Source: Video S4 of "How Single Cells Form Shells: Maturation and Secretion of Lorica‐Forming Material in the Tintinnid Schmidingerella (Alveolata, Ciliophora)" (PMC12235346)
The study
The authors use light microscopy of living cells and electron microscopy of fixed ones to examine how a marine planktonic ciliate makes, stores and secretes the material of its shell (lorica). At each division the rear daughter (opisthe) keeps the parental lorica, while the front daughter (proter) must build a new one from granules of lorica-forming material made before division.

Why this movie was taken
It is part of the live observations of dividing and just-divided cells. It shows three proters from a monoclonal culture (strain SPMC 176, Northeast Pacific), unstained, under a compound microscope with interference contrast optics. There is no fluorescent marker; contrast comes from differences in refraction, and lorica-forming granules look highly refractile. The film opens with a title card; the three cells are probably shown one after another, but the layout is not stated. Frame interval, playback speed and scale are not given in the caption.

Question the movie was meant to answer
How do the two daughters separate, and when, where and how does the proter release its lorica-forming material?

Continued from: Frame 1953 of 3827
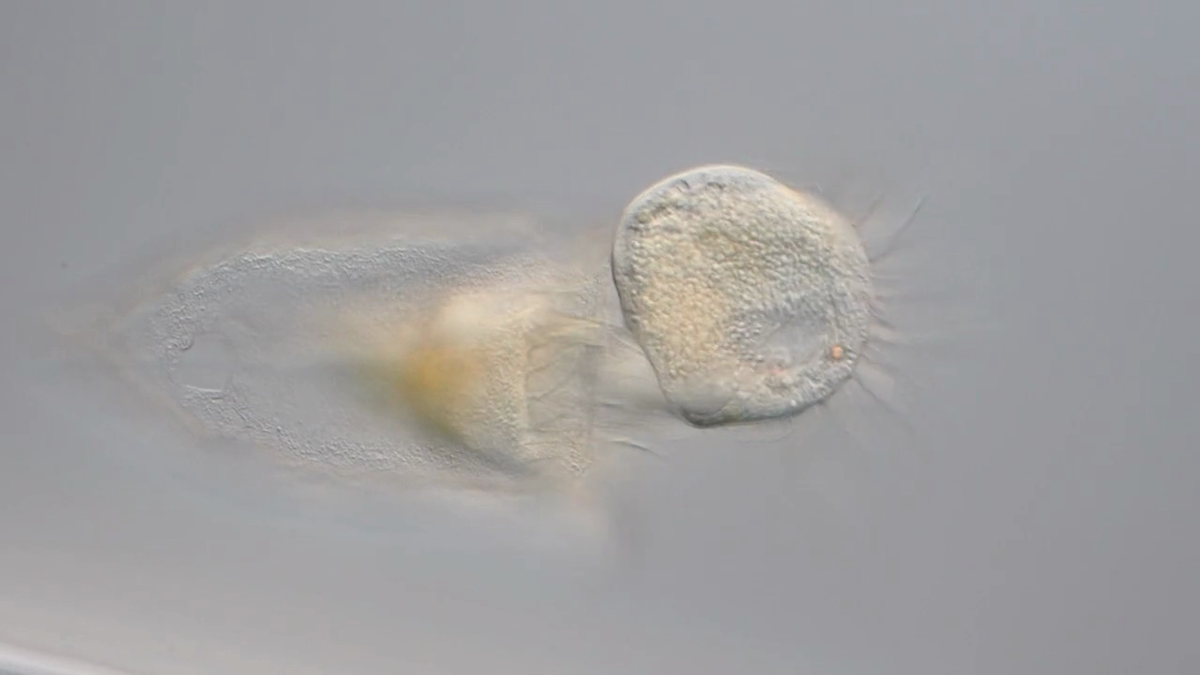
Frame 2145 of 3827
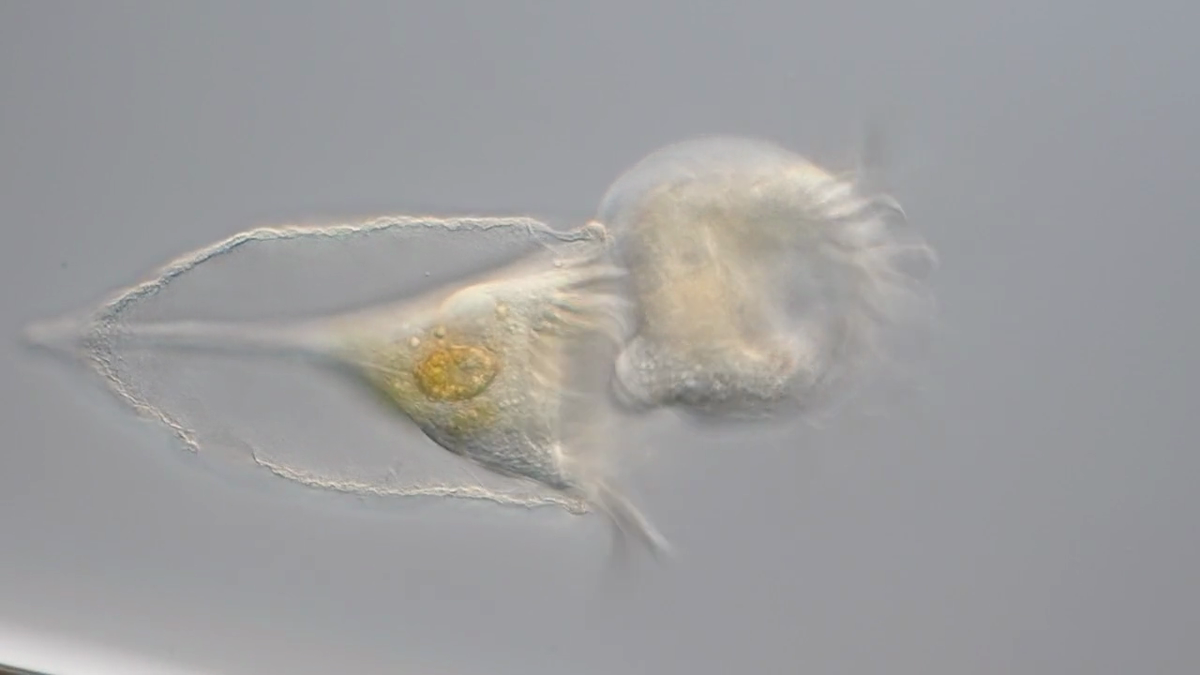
The daughters have probably finished cutting their bridge, although the proter still sits at the lorica mouth. As focus reaches the opisthe's midplane, the proter ends beside its sister's crown in a short, blunt, granular knob, and I see no strand crossing to the opisthe. That matches the first proter's stub and supports the pale band in my last note being bridge rather than membranelles alone. A thin link outside this plane remains possible, and the moment of breaking was not captured.

Before that, the pair barely changed while both crowns kept beating. The knob came into view through refocusing, so it was probably present all along and does not show a change of shape.

The proter's surface stayed paved with fine beads, with larger round globules along its rear margin, possibly the deeper reserve seen in the first cell. No free beads appear around it, so bulk secretion has not visibly begun. The opisthe remains anchored by a long, taut-looking stalk.

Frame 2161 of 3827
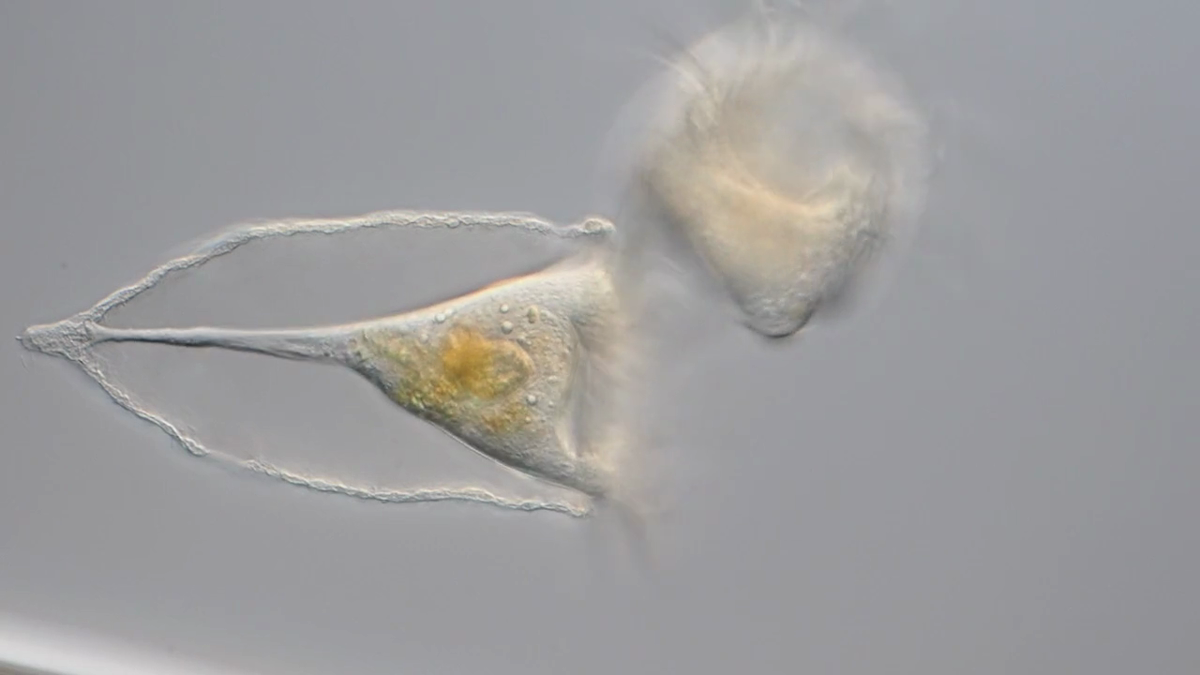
The proter remains close to the opisthe's crown in a new orientation, and its stub now appears to point free into the water, which favours a bridge already cut. The film fades out and back in, so an unknown time is missing and the turn itself is not seen. The rounded, granular free end resembles the knob seen just before the fade, though the free lobe of the proter could look similar. A blurred zone still spans the cells, but membranelles could produce it, so a thin out-of-focus strand is not excluded; a freed proter could also linger here.

The opisthe keeps its hold on the shell: its stalk is now sharp along its length and joins the lorica's base. Its cytoplasm shows scattered round globules beside the food vacuoles, so such globules alone do not identify lorica-forming material. Fine granules still pack the proter's visible end, and no free beads surround it, so bulk release is still not evident.

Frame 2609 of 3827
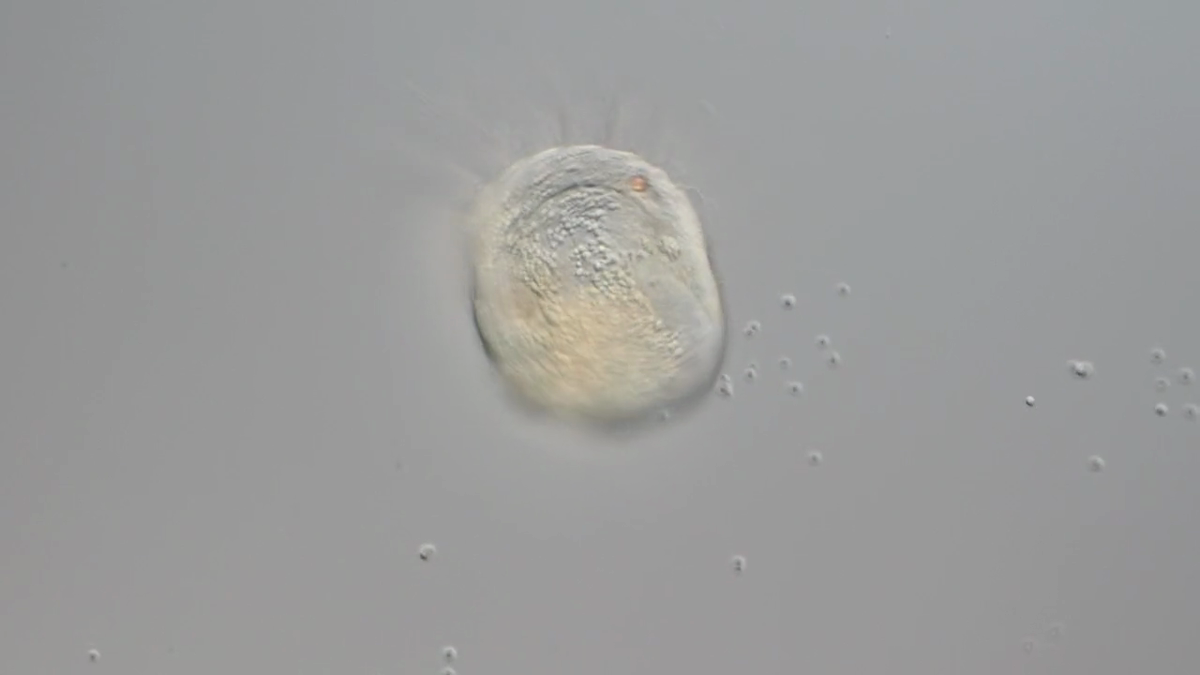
The second pair has now separated, and the proter is later seen with shed beads around it, the same order as in the first cell. Early on, the proter shifts and turns beside the lorica with its granular stub pointing free. A faint thread also runs from another part of its margin toward the lorica mouth, then hangs from the proter as a fine, bent filament. It does not rise from the stub, so it may be a last strand of the bridge or only a long cilium.

Faint, out-of-focus rings near the just-freed proter may be the first beads. The film then jumps without a fade, at about frame 2320: the opisthe is gone from view and trails of sharp beads already lie around the proter. The start of release and its delay after separation are therefore hidden. Dozens of beads lie scattered as the cell turns, with fresh-looking groups beside its flanks. Release of lorica-forming material is thus evident only after separation, though exocytosis remains unseen.

Globules of similar size still crowd the cytoplasm behind the crown, so plenty of stock probably remains. The beads stay discrete, and no wall has formed.

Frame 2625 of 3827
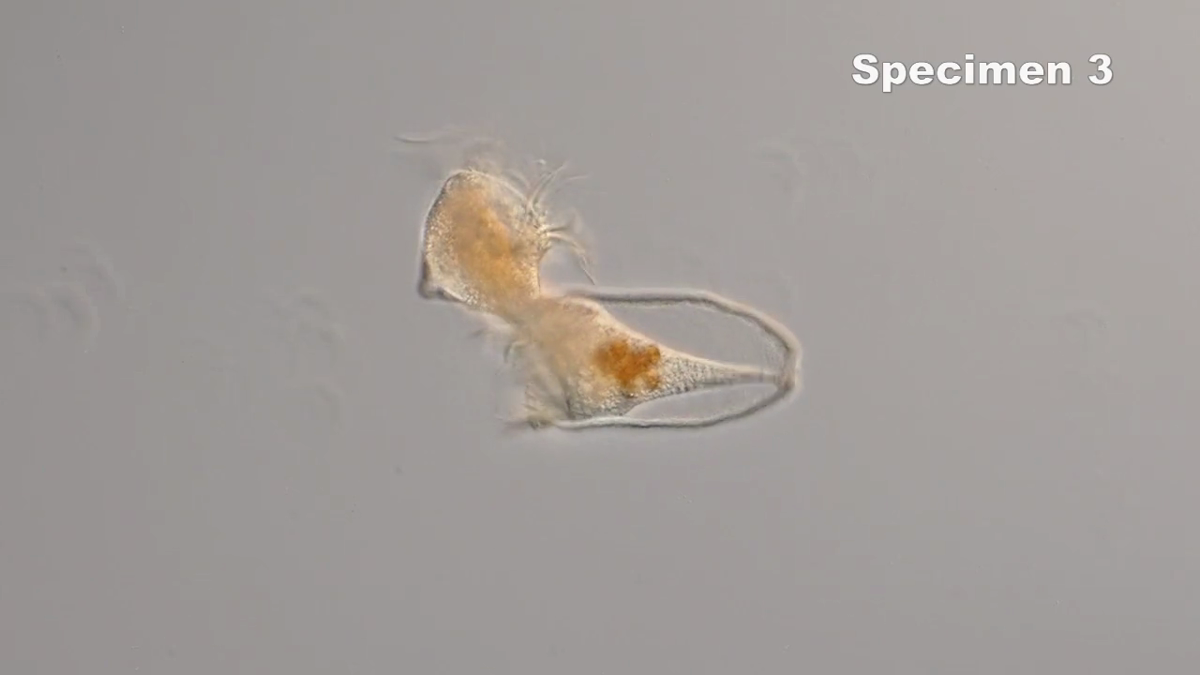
A third pair now shows the system before separation, with the daughters still sharing a broad neck of cytoplasm. This neck looks wider than the bridges seen in the first two pairs, so cytokinesis is probably at an earlier stage, although viewing angle could contribute. Both daughters already have membranelles, the opisthe's emerging at the lorica mouth beside the neck. The proter's pointed rear corner is free, which supports the off-axis joining inferred earlier.

Fine granules line the proter's cortex around a diffusely pigmented interior, while the opisthe holds its pigment in one compact mass, probably food vacuoles. Ingested material may therefore be shared unevenly, or be at different stages of digestion. The opisthe's tapering rear is also densely granular down toward the stalk, so a beaded cortex alone does not prove lorica-forming material, and my readings of the proter's cortical stock need that caution. No clear free beads surround this pair, consistent with release awaiting separation.

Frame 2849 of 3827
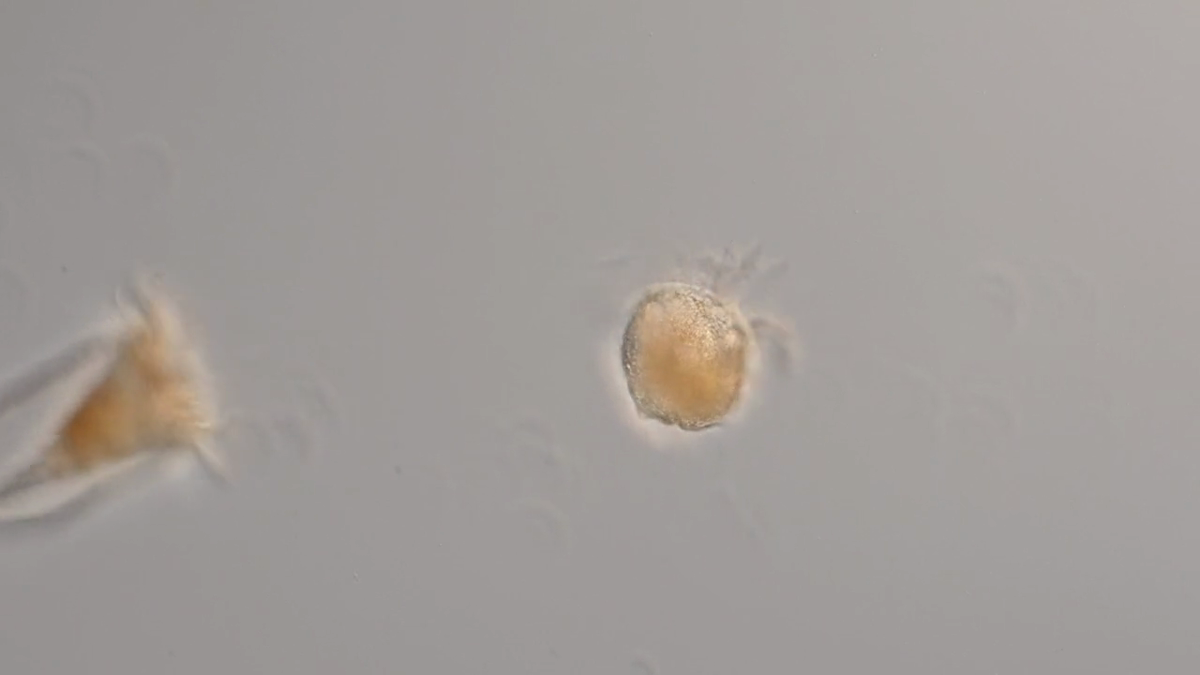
The third pair completes cytokinesis, with the opisthe swinging about a narrowing bridge before the daughters part. The opisthe and its shell turn roughly half a circle while the proter at first keeps nearly the same orientation, so most of the bending, and perhaps twisting, falls on the neck. The broad neck becomes a slender taper during this swing. As in the first pair, the beating crowns probably supply pull while cortical constriction thins the bridge. The daughters later lie crown to crown, possibly still linked, and then are clearly apart; the break itself is not visible.

The opisthe's pigment briefly resolves into discrete round bodies, strengthening their reading as food vacuoles, whereas the proter's pigment remains diffuse.

The freed proter rounds in outline, though turning may contribute, and refractile granules still pack its cortex. Its margin opposite the visible membranelles is now uneven, which could be early release or the bridge remnant. No clear free beads surround it, so bulk secretion has not visibly begun.

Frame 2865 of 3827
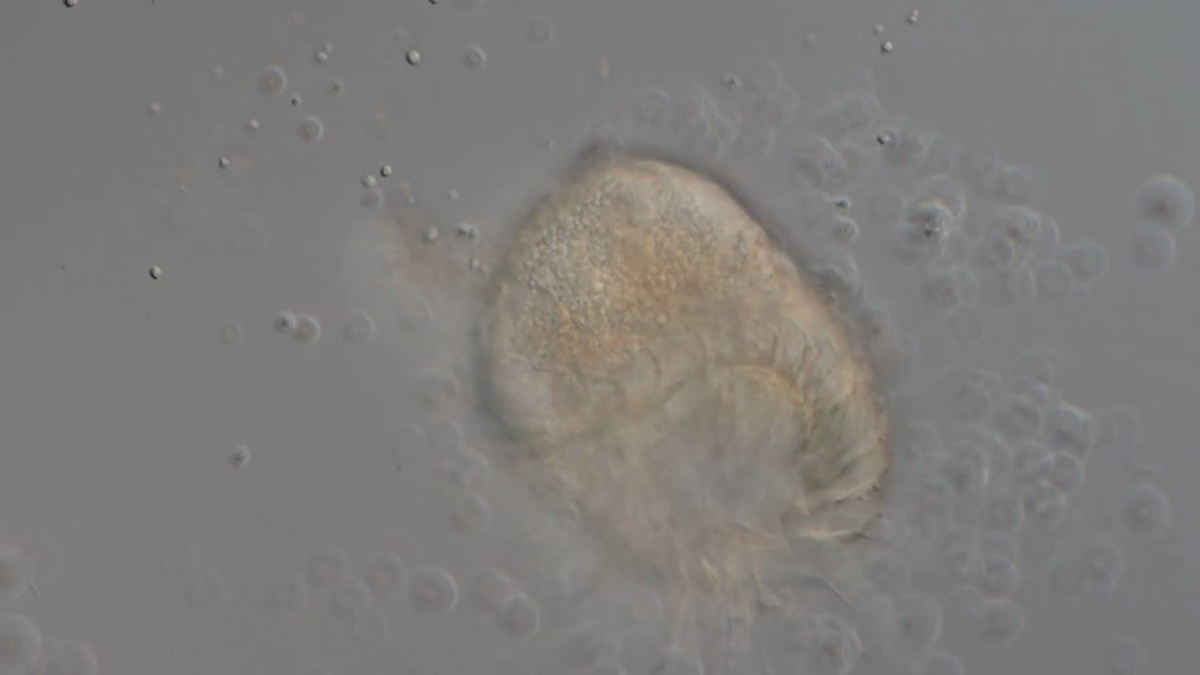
The third proter has probably moved from storing lorica-forming material to releasing it, although the film fades out and returns at much closer range, so the onset is not seen and an unknown time is missing. I assume this is the same cell, as with the first proter's close-up. Dozens of discrete beads now surround a cell with no lorica. They are densest along the flank beside the crown and in front of it, but membranelle currents could have gathered them there, so this does not locate the release site.

The rear half is still paved with fine granules, several about the size of the sharply focused free beads, so release is probably only partial. The open ring of membranelles frames the oral cavity, and a blurred, pigmented projection on the opposite flank could be the bridge stub or expelled food residue.

Just before the cut, the uneven margin formed a small corner with nothing detaching, which favours a bridge remnant or the cell's rear over early release.

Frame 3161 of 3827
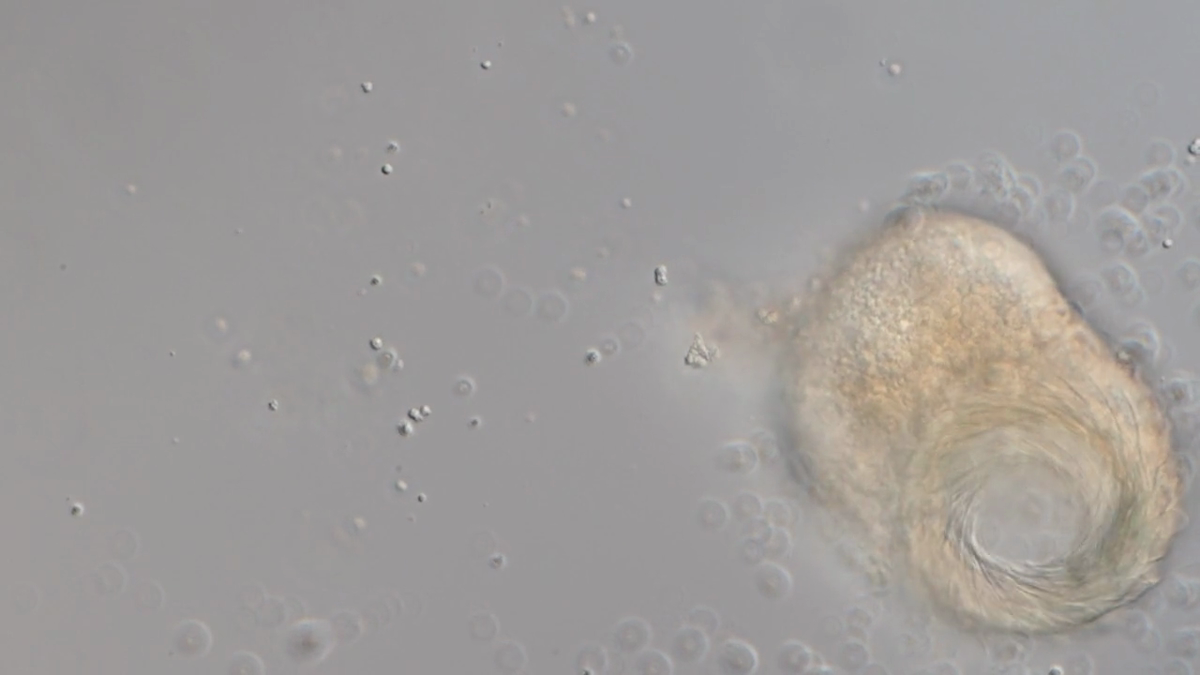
The third proter is releasing beads of lorica-forming material in small batches, and the clearest source is now the flank bearing the pigmented projection, away from the crown. Beads appear beside this projection, drift outward as a loose group, and are followed by more, including an angular clump next to it. They are sharp in nearly the same focal plane as the cell surface, so they are probably recent and still suspended. Release through the projection itself is unproven, since the membrane crossing is unseen. Pigmented specks lie among the beads, so some food residue may be shed too.

On the crown side, dozens of beads of mixed sizes come into focus below or above the cell and keep their pattern beside the whirling membranelles. They are probably stuck to the glass, so my suggestion that currents gathered them loses support, though earlier sweeping is possible. The larger beads may be fused ones.

Granules still pave the rear half without visible depletion, and no wall has formed.

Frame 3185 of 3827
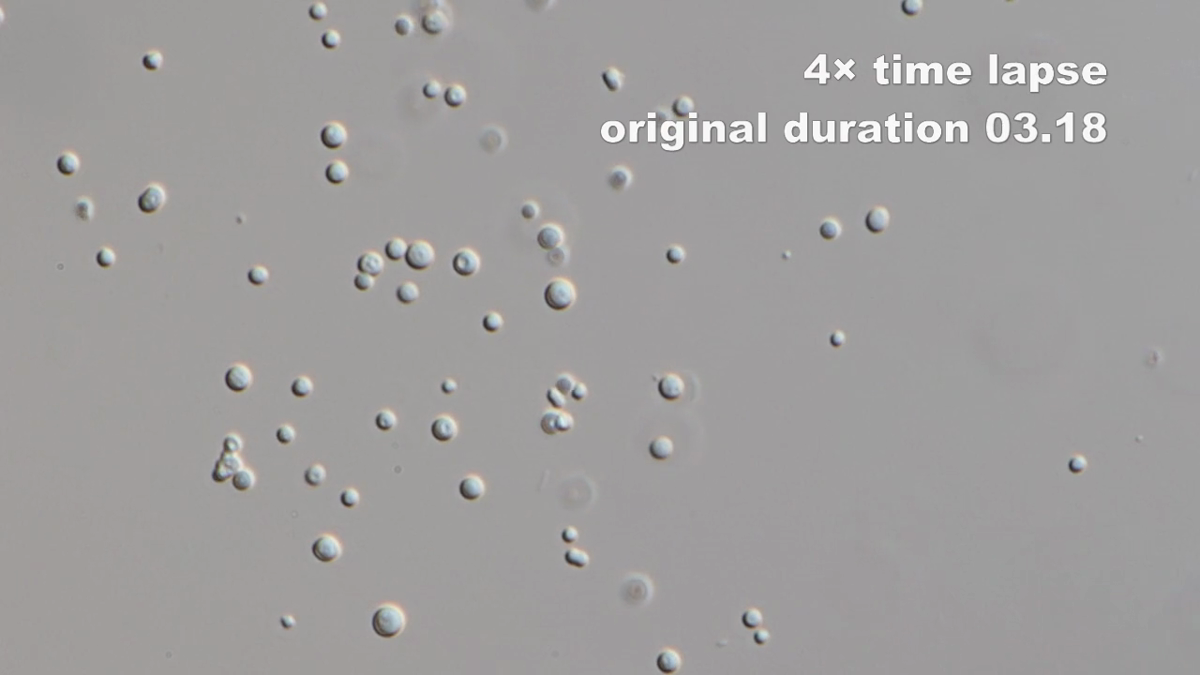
Released lorica-forming material now appears on its own, as separate globules with no proter in view, so whatever they do next depends on the material itself. The film fades out and returns on this field as a 4× time lapse, probably covering 3 minutes 18 seconds. Which proter shed these globules, and how long ago, is not shown.

The globules remain round and sharp-edged, which suggests a cohesive, poorly soluble material. They vary widely in size, and several enclose a paler spot or inner ring, perhaps a core that has hydrated differently, although refraction could produce some of this. The larger ones might have swollen or merged, but magnification may differ here, so I cannot claim growth. Some touch in pairs and short clusters, which fits stickiness, yet they keep their boundaries.

Most stay in place while a few shift slightly, so many are probably stuck to the glass. So far no fusion or wall formation is visible. The third proter did not visibly change before the cut.

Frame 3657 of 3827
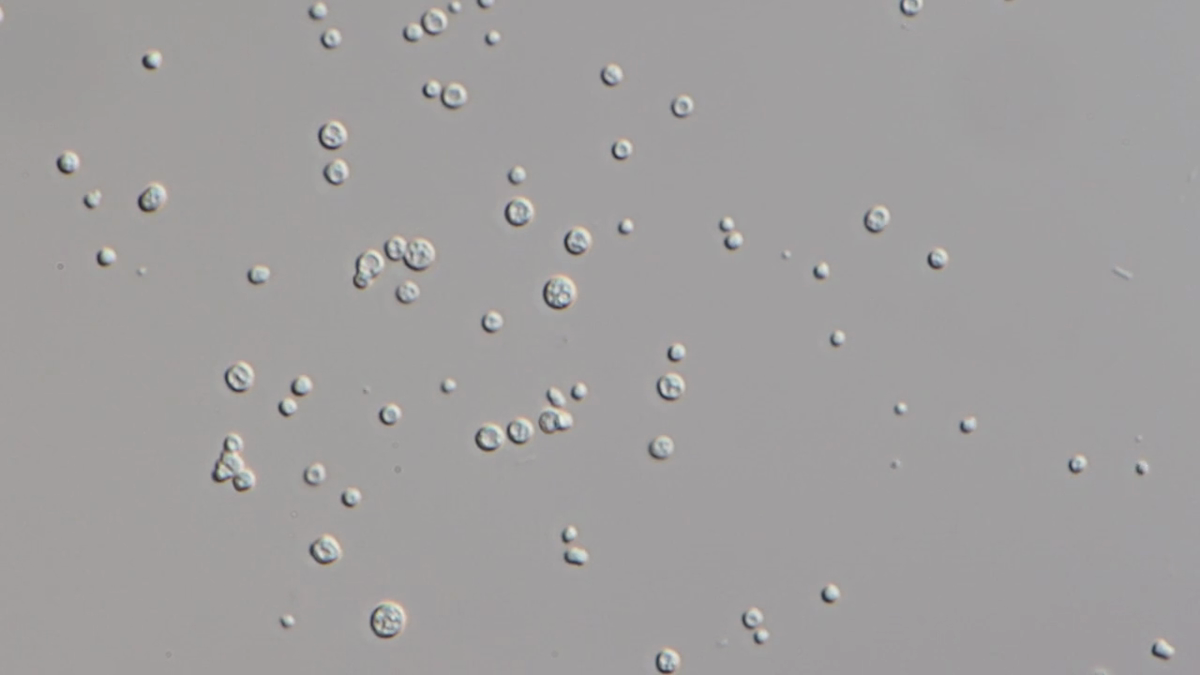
The released lorica-forming material is changing from inside, without any cell present. Globules that looked nearly uniform, or held one faint spot, develop clear rings and then several pale compartments. The change builds up gradually, continues on both sides of a brief fade, and is plainest in the larger globules, including ones that stay put and in focus, so my earlier caution that refraction alone might make the inner rings now carries less weight. It is fastest in the first half to two thirds of this interval and then levels off in most large globules. Water uptake or separation of the material into denser and more watery phases could produce it. Five large globules widen by at most about 11%, several hardly at all, and the smallest do not measurably, so swelling is slight beside the at least 4.5-fold increase inferred between stored material and finished wall [PMC11853588]. Some tintinnid walls are alveolar, and these compartments may foreshadow such chambers, though that link is a guess.

Blurred globules drift in and sharpen as they come to rest, consistent with sinking onto the glass. Two touching globules separate again, so adhesion between them is weaker than I inferred. None clearly fuses, so building a wall probably requires the cell to gather and shape the material.

